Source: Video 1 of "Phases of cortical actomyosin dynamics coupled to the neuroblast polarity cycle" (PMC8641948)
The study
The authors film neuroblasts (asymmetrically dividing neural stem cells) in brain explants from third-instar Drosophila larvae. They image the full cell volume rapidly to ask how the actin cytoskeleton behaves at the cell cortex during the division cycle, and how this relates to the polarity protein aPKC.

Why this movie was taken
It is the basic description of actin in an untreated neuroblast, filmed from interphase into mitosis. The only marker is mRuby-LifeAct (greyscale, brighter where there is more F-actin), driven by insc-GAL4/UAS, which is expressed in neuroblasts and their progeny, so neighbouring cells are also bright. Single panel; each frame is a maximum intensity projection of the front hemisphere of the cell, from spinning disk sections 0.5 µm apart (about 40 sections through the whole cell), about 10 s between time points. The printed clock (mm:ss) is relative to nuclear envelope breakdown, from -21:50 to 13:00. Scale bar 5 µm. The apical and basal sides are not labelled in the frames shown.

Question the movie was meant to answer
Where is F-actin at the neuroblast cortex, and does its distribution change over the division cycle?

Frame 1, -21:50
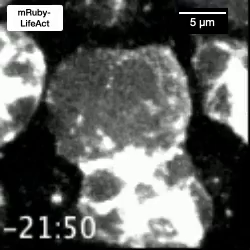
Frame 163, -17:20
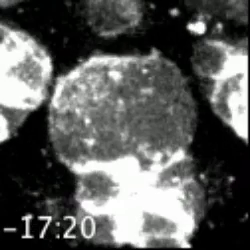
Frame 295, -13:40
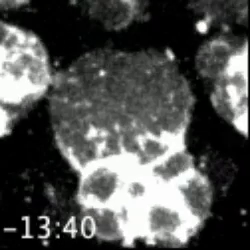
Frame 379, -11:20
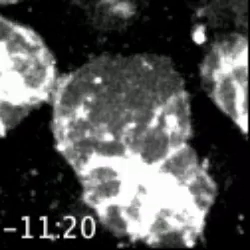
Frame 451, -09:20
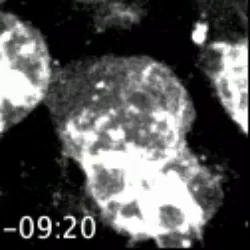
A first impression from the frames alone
Interphase waves may be one or a few wavefronts circulating around the whole cell, half hidden behind it. Seen: F-actin brightens first one flank and then the other (frames 1, 36, 72, 108, 163, 180, 216). The notes give 30-50 s to cross the visible side and 70-100 s between waves, so the interval is about twice the crossing time. Several successive waves (about -18:40, -17:30 and the next) start on the same flank, as expected if a front crosses the visible side, passes behind and returns. Inference: a rotating wave, with occasional reversals when fronts collide or re-form, could explain both rhythm and direction without a separate pacemaker. The alternative is independent firing at random sites whose refractory time happens to match.

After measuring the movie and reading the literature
Actin wave may circle the stem cell
In one of three filmed fly neural stem cells, bands of actin crossed the visible face in the same direction in 8 of 9 successive waves before division, with the two edges lighting in turn, as if one band were circling the cell, but the back half that would prove it was never shown.

The decisive test could not be done: no movie opened shows the rear of the cell. What follows tests only what a circling front should look like from the front.

The neuroblast cortex before division is crossed by bands of F-actin. In Video 1 the rhythm is real. After duplicated frames were removed, rim and face kymographs show left-rim peaks about 96 s apart, with the visible cortex nearly dark between waves. Three successive waves run left to right with delays of 28-32 s. But the wave before them ran right to left, the one at -862 s is reversed, and one near -780 s is almost simultaneous. The crossing takes about a third of the interval, not half, and the rim brightens before the face on both flanks, which a simple front leaving on one side would not do. Video 1 has travelling waves with a short run of one direction; circling is not established there.

Video 3 is better because it includes a medial section. From about 11 to 2.5 min before nuclear envelope breakdown, a right-rim peak falls between left-rim peaks in 8 of 8 intervals, and right leads left on the front face in 8 of 9 waves, the first being opposite. Raw frames show 5 of 6 waves starting on the right. The period is 65 s; about 0.59 of it is spent crossing the front and 0.41 unseen, close to an even circuit. Before this run, left and right were poorly related, and the band-pass filter returns a weaker gradient even in mitosis, so I rely on the raw peaks. Video 2 has opposite sides out of phase but no sustained direction. The sustained pattern is therefore seen in 1 of 3 cells.

A wave that sweeps front and rear together and is then re-fired on the starting side would look the same, as would a return over the apical pole. The return route and the cause of the rhythm are untested. I put circling at about 0.5 in the Video 3 run and 0.3 in Video 1.

The source paper already reports waves crossing the cell, often equatorially, in variable directions, plots the Video 3 stripes from the front and draws a one-way crossing. I found no statement about return behind the cell. Waves that travel around mouse blastomeres are published, so this would be a new case of a known kind. The authors' full-volume stacks could settle it.

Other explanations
1) Repeated one-way sweep: each wave passes front and rear together, dies on the far side and the starting side re-fires. For: gives the same front gradient, the same alternation of rims and the same rim/face order; fits the source wording that a new pulse follows completion of the last. Against: re-firing must keep matching arrival over 8 intervals in Video 3. Not excluded. About 0.35 for Video 3, about 0.35 for Video 1.

2) Independent firing at varying sites with refractory time. For: reversals and near-synchrony in Video 1, incoherent early Video 3. Against: 8 of 9 same direction later. About 0.1 for Video 3, about 0.3 for Video 1.

3) Return over the apical pole or a spiral on the front, not behind the cell. For: in the Video 3 medial section phase rises from left (0) over the apex (about 32) to right (114-168), though coherence at the apex is only 0.25-0.47; in Video 1 the top rim lies between left and right. This is a different route of circling, and it cannot be separated from rotation about a tilted axis without the rear.

4) Artefact (focus, drift, duplicates, edge brightening): unlikely, since left and right are out of phase in the same exposures; edge viewing changes amplitude, not peak order.

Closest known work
PMC8641948 (opened): nearest for the cell. Already reports travelling, mostly equatorial pulses, increasing regularity and the stripes of Video 3. Left as new: the count of same-direction waves, the medial rim alternation, and the possible return behind the cell.
PMC8982894 (opened by passages): nearest for the idea. Mouse blastomere periodic cortical waves of contraction 'travel around blastomeres', and period is considered against distance to travel round the cell. Same kind of motion; different cell, contraction waves.
PMC12148041 (opened, no match for rotat/spiral/circumfer/neuroblast): actomyosin waves in Drosophila fat body cells travel to the rear.
PMC8174105 (opened by passages): interphase neuroblast membrane described as relatively static; no rotating wave found.
Abstracts only: PMC10918254, PMC4753493. No direct match for revolving mitotic actin in my search.

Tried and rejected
'Always the same flank' in Video 1: rejected (first wave and -862 s wave reversed). Even rotation in Video 1: not supported (129 deg; rim first on both flanks). Later Video 1 (tp 48-90): mixed phases, many coherences 0.27-0.55. Winding number as proof: not accepted, mixed signs at the cell edge. Early Video 3: left-right coherence 0.02-0.59. Band-passed phases alone: not enough, because a gradient also appears in mitosis at lower coherence, so raw peaks and raw frames carry the claim. Figure 2-video 1 as replicates: 60 s per kept frame undersamples 65-96 s waves. My first draft gave the Video 3 front and hidden fractions the wrong way round; they are 0.59 visible and 0.41 unseen.

